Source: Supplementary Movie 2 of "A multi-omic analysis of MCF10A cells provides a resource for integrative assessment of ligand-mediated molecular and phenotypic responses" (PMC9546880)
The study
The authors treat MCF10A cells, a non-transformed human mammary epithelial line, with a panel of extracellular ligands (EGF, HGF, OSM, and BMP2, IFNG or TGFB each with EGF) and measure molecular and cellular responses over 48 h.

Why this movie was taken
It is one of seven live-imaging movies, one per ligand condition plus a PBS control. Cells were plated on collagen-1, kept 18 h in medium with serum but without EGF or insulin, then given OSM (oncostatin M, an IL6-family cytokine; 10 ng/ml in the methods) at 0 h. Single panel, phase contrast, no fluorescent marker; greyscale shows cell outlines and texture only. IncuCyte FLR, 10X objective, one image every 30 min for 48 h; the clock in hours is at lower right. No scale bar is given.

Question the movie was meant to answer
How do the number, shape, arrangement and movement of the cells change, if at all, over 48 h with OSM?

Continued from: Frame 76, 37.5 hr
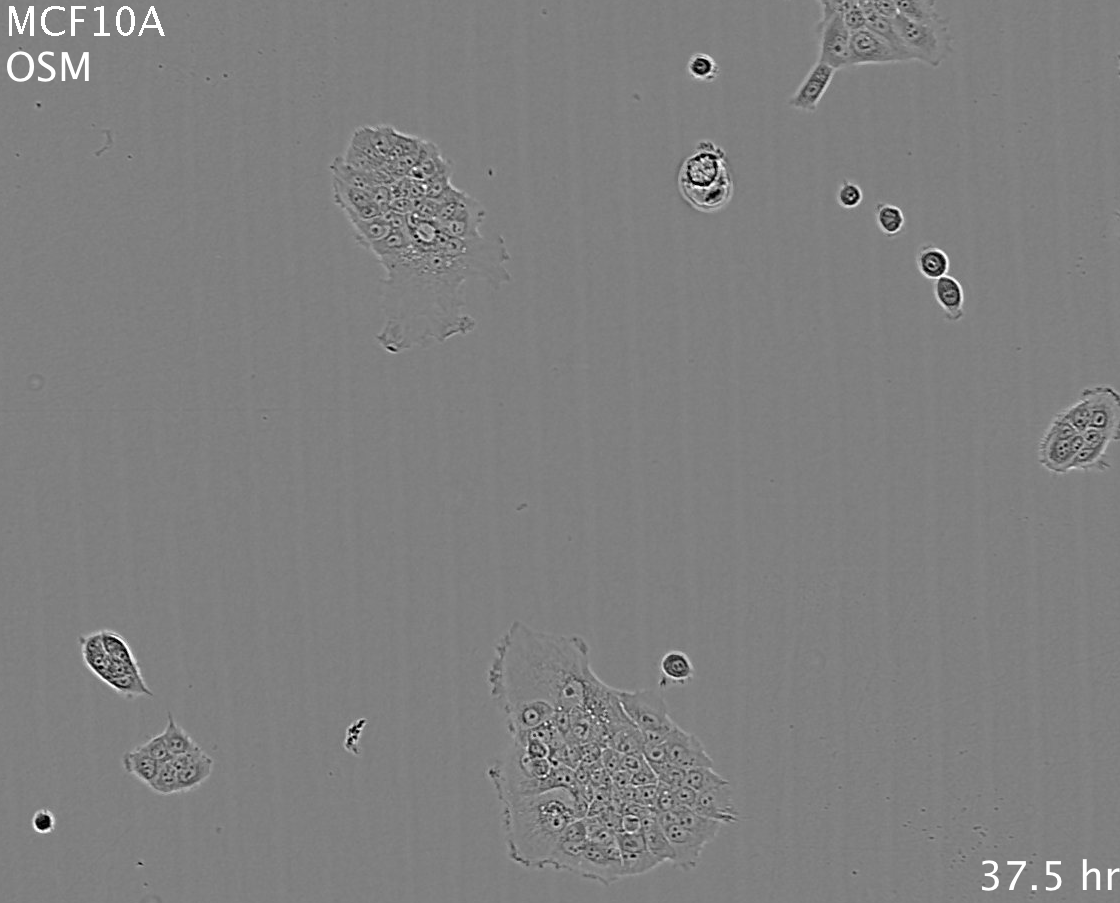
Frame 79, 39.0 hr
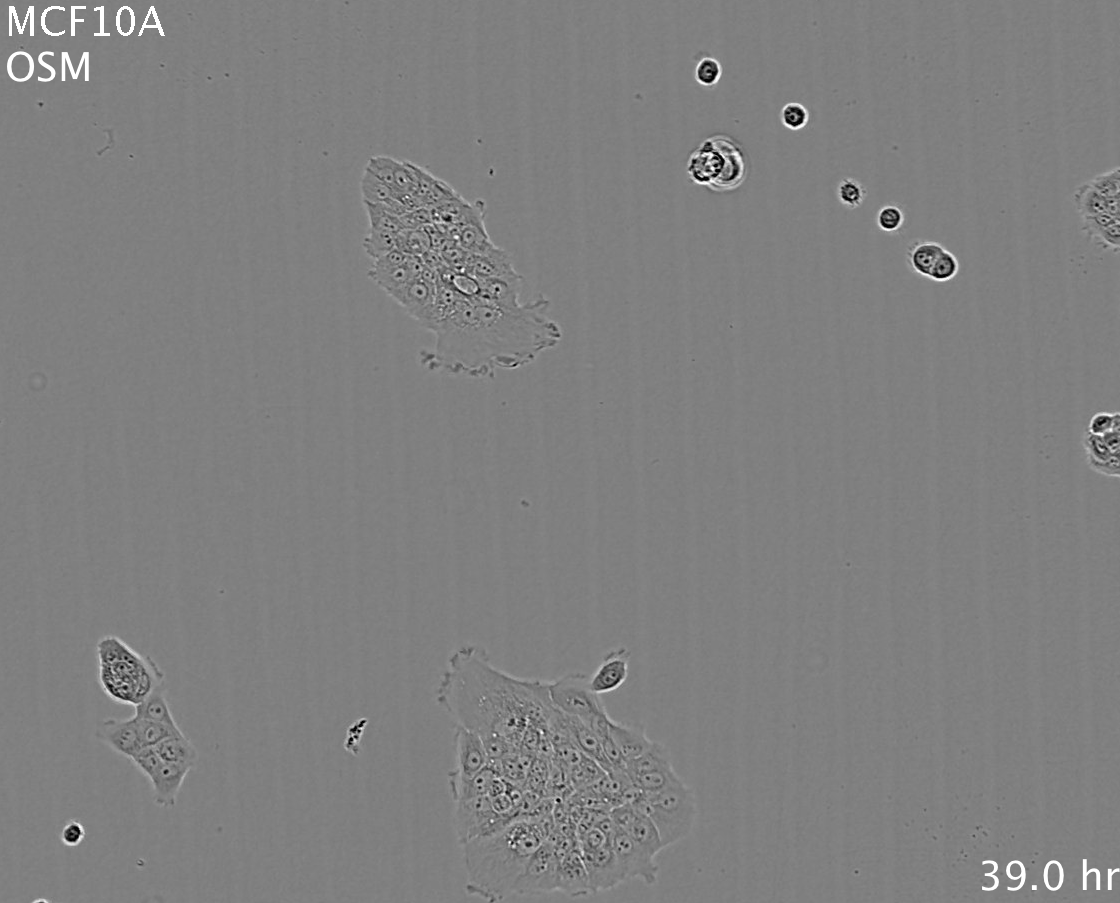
Contacts between singles and groups prove uneven, some releasing while others form. The spindle docked on the upper group lets go by 38 h and rounds up where it was left as the group migrates out of view, so I overstated how well that contact bore load. The round single beside the merged sheet instead respreads by 38 h with one end on the sheet, and still holds at 39 h. The left knot and the group below it also touch by 39 h, probably beginning cadherin contact.

The larger sisters shorten their bridge and compact by 38 h into a doublet with a broad shared face, so cell-cell adhesion now outweighs traction on collagen. The smaller sisters stay round and apart.

The upper-left sheet narrows as it advances behind its lamella, without tearing. Inside the merged sheet, a cell is in metaphase at 38 h, large, clear and round with a bar-like chromosome plate, and it is gone by 38.5 h. Cells packed in the sheet therefore still divide, with daughters that respread too quickly to pick out. Another group enters at right as the first one leaves, so counts still partly reflect migration.

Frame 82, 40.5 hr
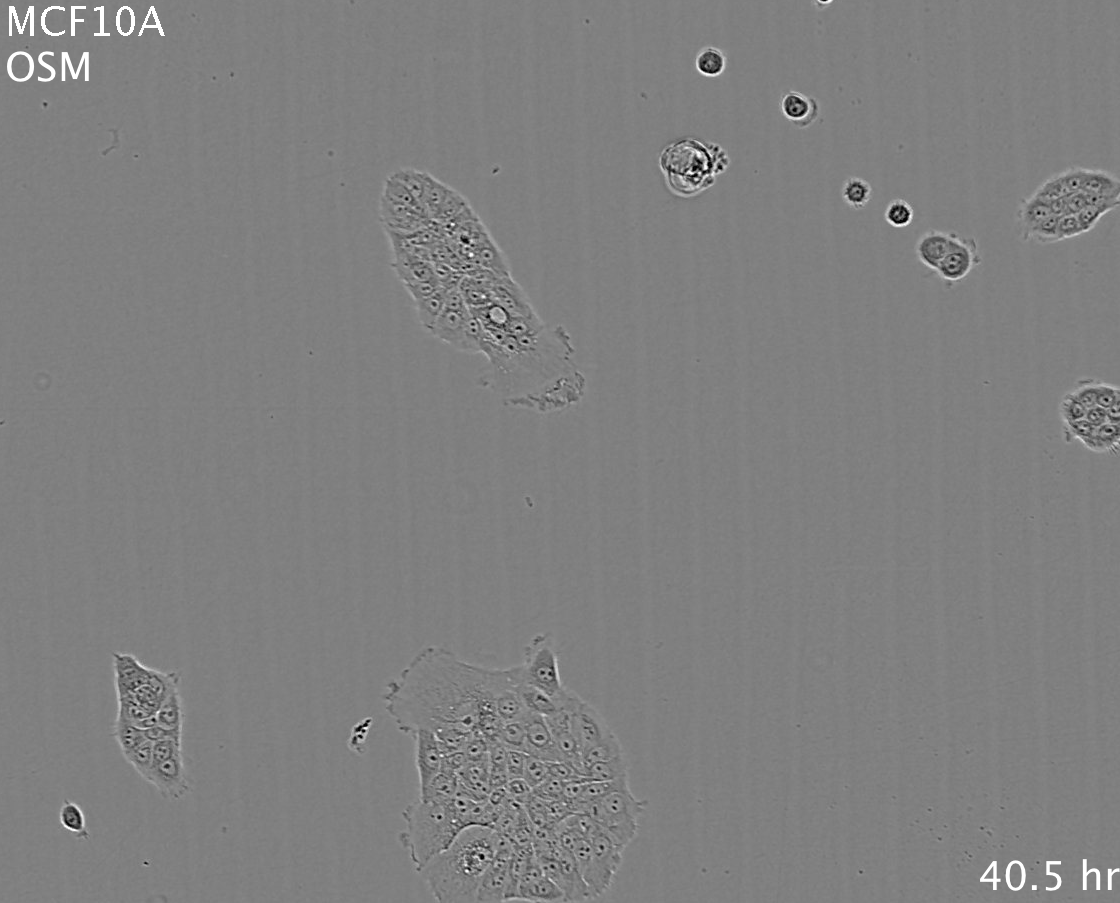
Contact now becomes full integration: the left knot and the group below it, only touching at 39 h, share a broad boundary by 40 h and form one flat, straight-sided group by 40.5 h. New cadherin junctions probably spread along the contact while the knot's tension relaxes. The single on the merged sheet also holds, shifting from a spindle to a broader, ruffled margin cell as the sheet crawls left behind its large lamella.

The upper-left sheet partly retracts its front by 39.5 h, splits it into two leading corners by 40 h, then keeps mainly the right one, as if competing leaders are resolved while the followers stay coupled. It also divides as it travels: a clear round cell inside it at 39.5 h holds two parallel bars, as in anaphase, and has merged back among its neighbours by 40 h. A clear oval within the sheet persists throughout, so it is probably a vacuole or enclosed space, not a dividing cell.

The larger sisters swivel together, then flatten and ruffle by 40.5 h without separating, so they regain spreading while keeping their contact. The smaller sisters remain round.

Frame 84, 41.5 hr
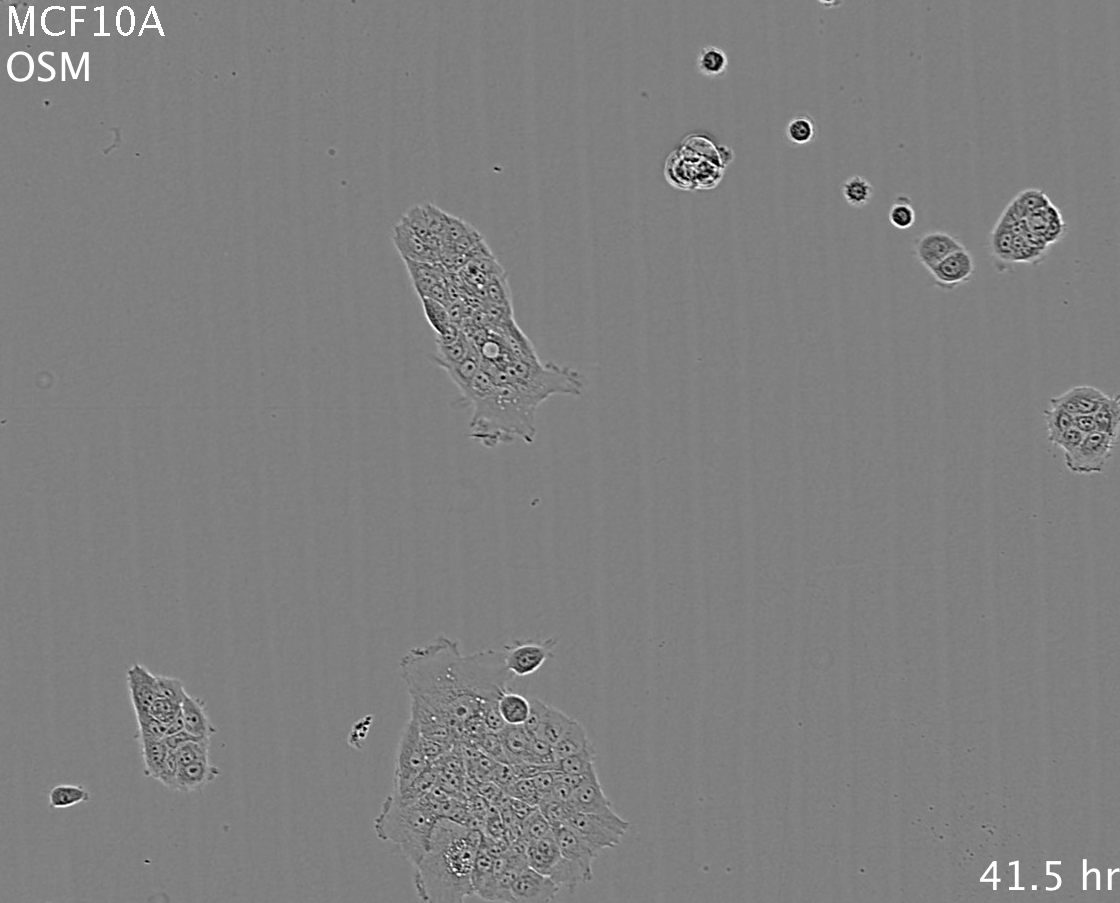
Traction at a sheet's edge now remodels its contacts. The recruited margin cell of the merged sheet is drawn out between taut concave edges at 41 h, then recoils by 41.5 h into a compact oval held mainly beside the large lamella. Next to it, a margin cell rounds within half an hour, probably entering mitosis, which may have loosened their junction. I therefore overcalled this cell's integration at 40.5 h.

The upper-left sheet regains its second leading corner by 41 h, then pulls the lamella between the two into a concave edge as its rear advances. Its leader competition was not resolved, as I had suggested. One flank cell contracts to a dark lens by 41.5 h.

The upper-right group crawls fully into view and compacts, with rounded cells along one edge; contraction or division could explain this. The right-edge group instead extends a lamella. The larger sisters lose their ruffles but keep a broad shared face, while the smaller ones approach and part, still round.

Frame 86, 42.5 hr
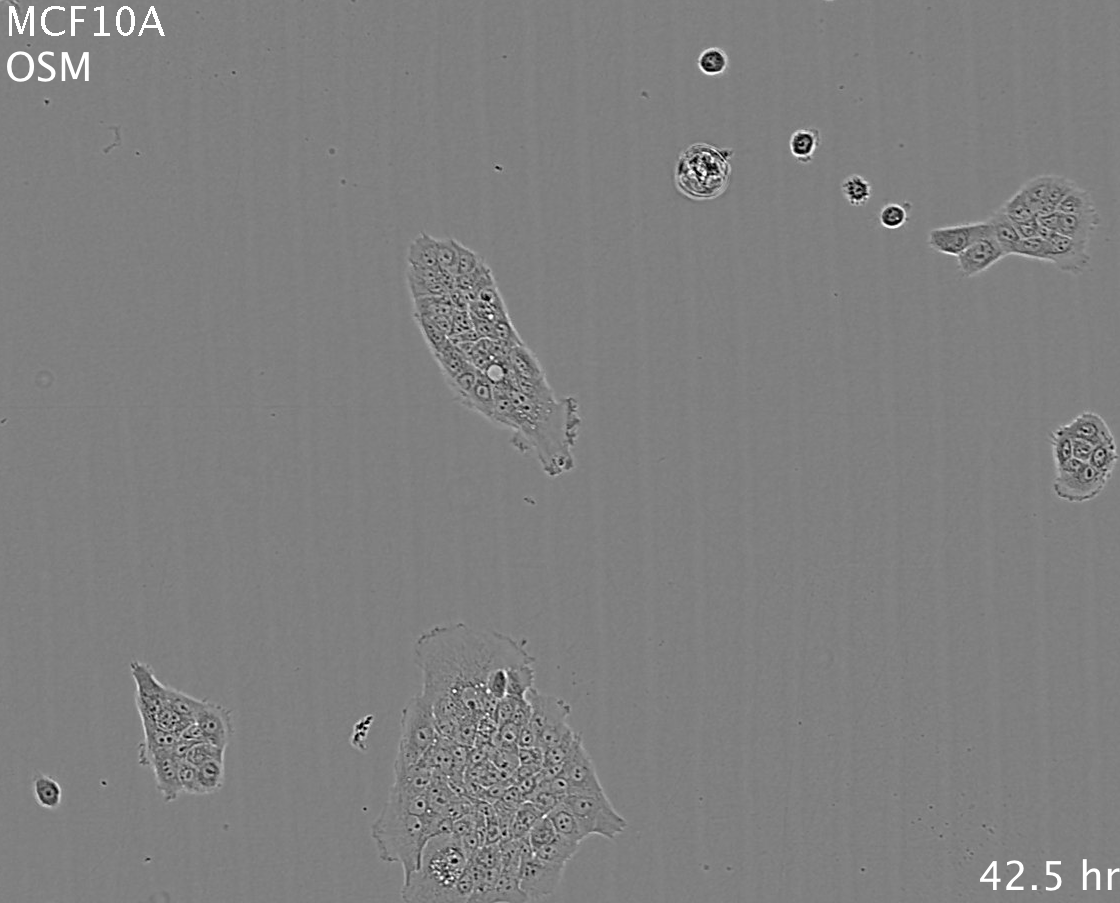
Joining now extends to the larger sisters: the upper-right group meets their doublet by 42 h through a narrow neck, and by 42.5 h they form one unit with taut concave sides. The joined cells spread as contact forms. The group's rounded edge cells flatten by 42 h, so they were probably contracted, though division is not excluded, and a broad lamella opens on the far side. New cadherin junctions thus appear to hold while Rac-driven protrusion pulls outward. Contact is not the sole trigger, because the doublet had flattened alone earlier; the smaller sisters stay round.

In the merged sheet, a round margin cell remains beside the lamella at 42 h and is replaced by two adjacent cells at 42.5 h, one still condensed. This is probably a division, but the recruited oval vanishes among them, so identities are uncertain.

The upper-left sheet retracts its front at 42 h, then rebuilds a lamella on the right as its rear advances; its dark flank cell respreads.

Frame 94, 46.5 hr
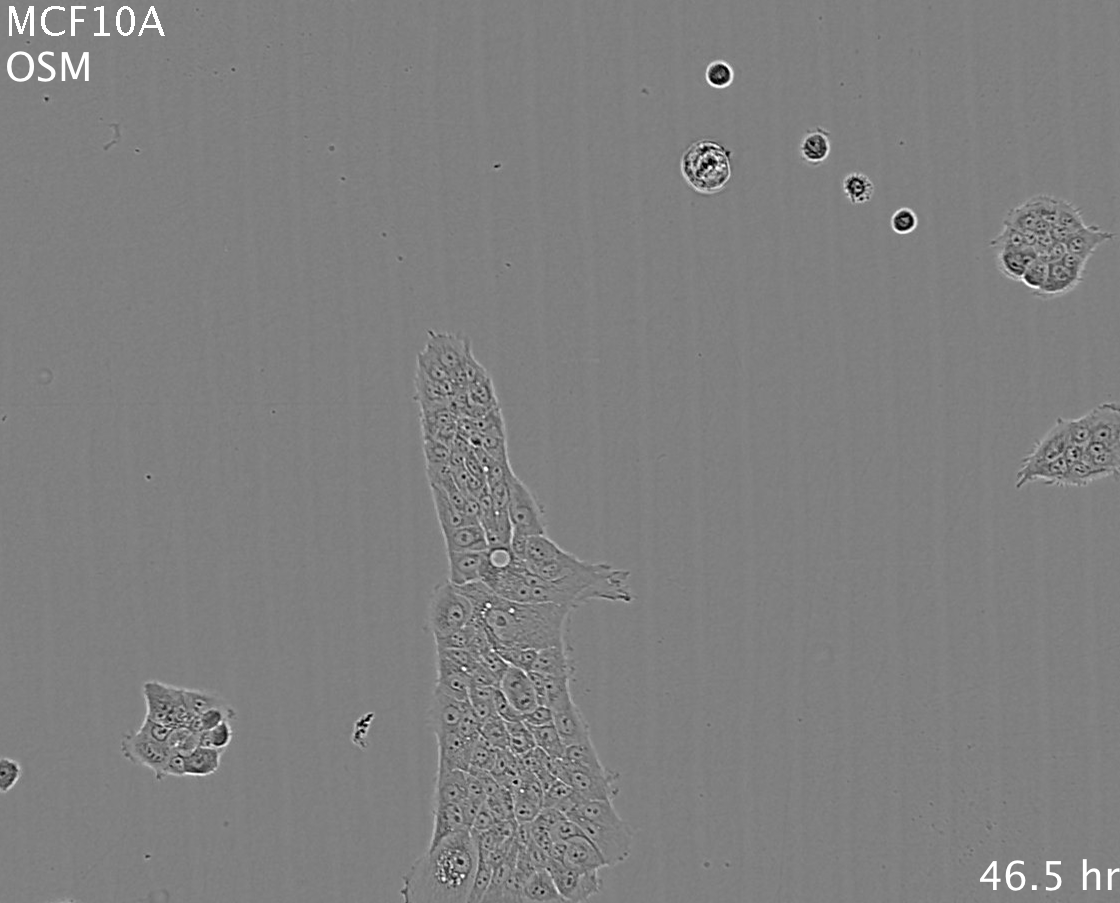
The two large sheets fuse, so cohesion now links most of the cells in view. Both fronts advance into the gap, lamellae touch by 44.5 h, and a narrow bridge at 45 h becomes a broad, cell-filled junction by 46.5 h. The opposing lamellae disappear where they meet, while another fans out sideways from the joint by 45 h, is broad at 45.5 h and narrows into a pointed, concave-edged protrusion by 46.5 h. Contact probably suppresses Rac locally as cadherin junctions form, redirecting protrusion to free collagen. The upper sheet's rear pauses around contact, then advances again, and the joint's flanks straighten, consistent with shared actomyosin tension.

The sheet keeps dividing while it fuses: at 45.5 h one cell near its left margin is round with a metaphase plate, and lower down two condensed daughters are separating; both blend in by 46 h.

The upper-right group draws the doublet in completely by 44 h, when a rounded, barred cell at its edge is probably in mitosis; it is gone by 44.5 h. The left group pulls in its long tail and has several rounded cells from 46 h. The isolated round cells neither spread nor join. The vacuolated sphere elongates and rounds again, weakening my suggestion of death.

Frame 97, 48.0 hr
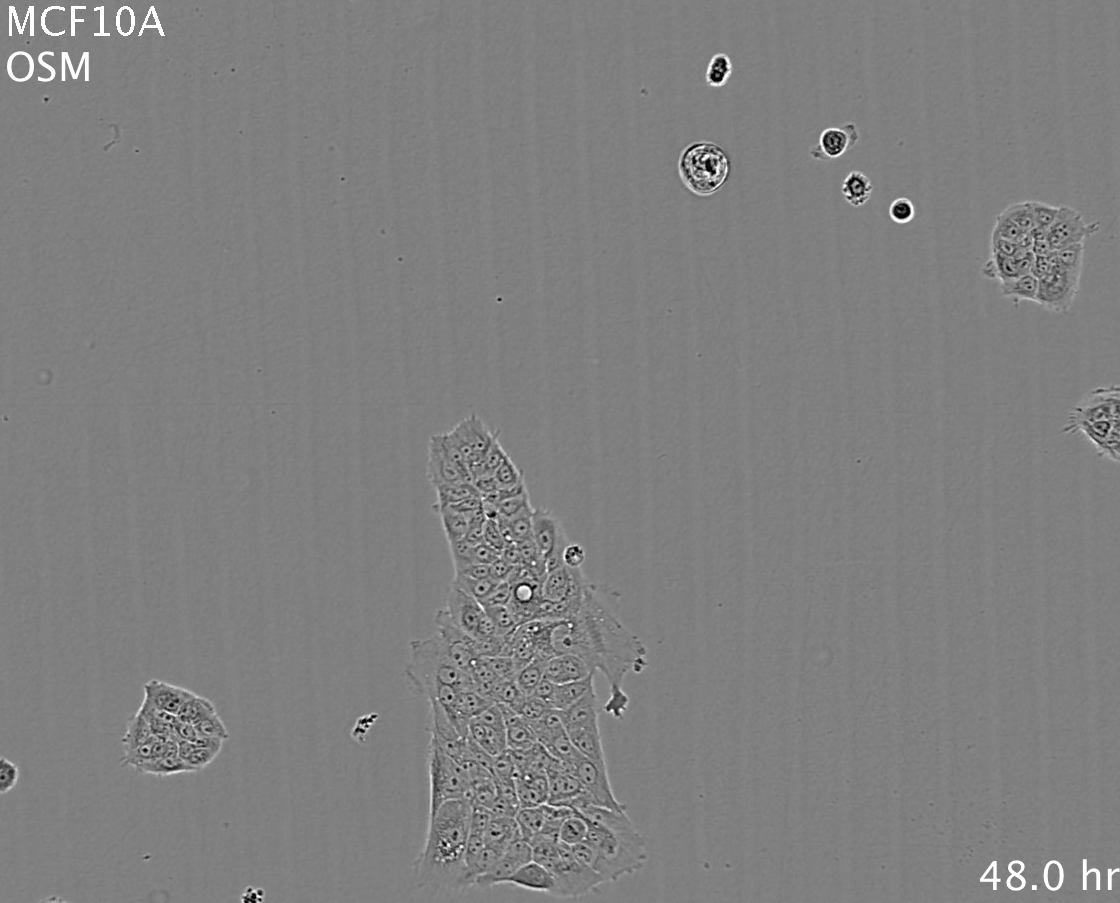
The fused sheet holds as one tissue and shortens: its upper rear advances, fastest before 47 h, while its lower margin rises into view by 48 h. Shared actomyosin tension and convergent crawling probably pull both ends inward through cadherin junctions. The side protrusion thins at 47 h, gives way to a lamella by 47.5 h, then spreads further and trails a narrow tail. Small dark bodies at its rim and a beaded body beside the sheet are new at 48 h, possibly debris or apoptotic remains.

Division continues to the end. Near the sheet's lower margin a pair of condensed daughters is separating at 47 h. The left group shows two rounded halves at its edge at 47 h, probably sisters, and is flat by 48 h. The topmost single also divides by 47 h, and another extends small lamellae, so my view of these singles as unresponsive was too broad; roundness does not exclude cycling. The upper-right group reflattens, while the right-edge group withdraws, leaving retraction fibres.

Over 48 h, this movie shows continued division and growing cohesive, motile groups rather than lasting scattering, with immigration inflating the count. In the PBS movie of the same set, cells stay almost in place and form no travelling sheets, so the collective movement probably depends on OSM.

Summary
MCF10A cells balance integrin traction on collagen against cadherin contacts with neighbours. OSM probably acts through gp130, JAK and STAT3, but no marker reports signalling here. At 0 h, starved cells are sparse, narrow and mostly single or end to end. By 12 h they have divided several times and make and break contacts. A mitotic burst from about 15.5 to 18.5 h leaves many upper-area daughters small and round, while the lower group crawls as a unit. From 27 h, larger cohesive sheets crawl in behind thin, ruffled leading cells. The lower group joins one of them at 29-30 h, and the merged sheet recruits singles thereafter. Cells go on dividing among singles and inside the sheets, where metaphase or anaphase is seen at 38, 39.5 and 45.5 h, without breaking them. Groups alternate between broad lamellae and taut, compact outlines, probably as Rac-driven protrusion and actomyosin tension take turns. The two large sheets touch at 44.5 h and fuse by 46.5 h. At 48 h they form one tall, shortening tissue, with smaller compact groups and a few round singles nearby.

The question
The movie answers largely. Cell number rises through division from 4 to 47 h, most densely at 15.5-18.5 h, and through immigration of whole sheets, so the count is not a proliferation rate. Shape splits: grouped cells become flat and closely packed, while many singles become round (25 and 33 h). Arrangement shifts from scattered cells and short chains at 0 h to cohesive sheets at 33 and 39 h, and one fused sheet at 48 h. Movement becomes mainly collective, with frequent turning and no lasting scatter. The control movies support an OSM effect. With PBS, similarly sparse cells stay almost in place for 48 h, form no travelling sheets, and beaded bodies collect. A denser second OSM field also forms compact, smooth-edged sheets, whereas with OSM plus the JAK inhibitor ruxolitinib the cells keep a spiky, spread network. Later work also finds compact clusters and collective migration in MCF10A with OSM, with strong STAT3 phosphorylation and weaker AKT activation than EGF (PMC13720081). With one field each, size of effect and proliferation rate remain unmeasured here.

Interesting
First, upper-area neighbours divide almost together at 17-18 h. OSM may release G1-arrested cells, but shared ancestry or serum exposure could explain it. I am confident of the clustering, not its cause. A FUCCI reporter, with and without OSM or a JAK inhibitor, would test it.

Second, small round singles stay unspread for many hours yet remain alive, and one divides by 47 h, while grouped cells flatten. Such singles also persist in the second OSM field but are few with ruxolitinib, so JAK signalling may weaken the spreading of lone cells. Neighbour contact may restore it, but groups also round and one doublet flattened alone, so my confidence is moderate. E-cadherin blockade and paxillin imaging, or pushing singles against a group, would test this.

Third, opposing lamellae vanish where sheets meet (44.5-46.5 h) while another opens sideways from 45 h. Contact may suppress Rac locally and redirect protrusion. The fusion is certain, the mechanism a guess. A Rac FRET sensor with labelled E-cadherin would show whether Rac falls as junctions form.

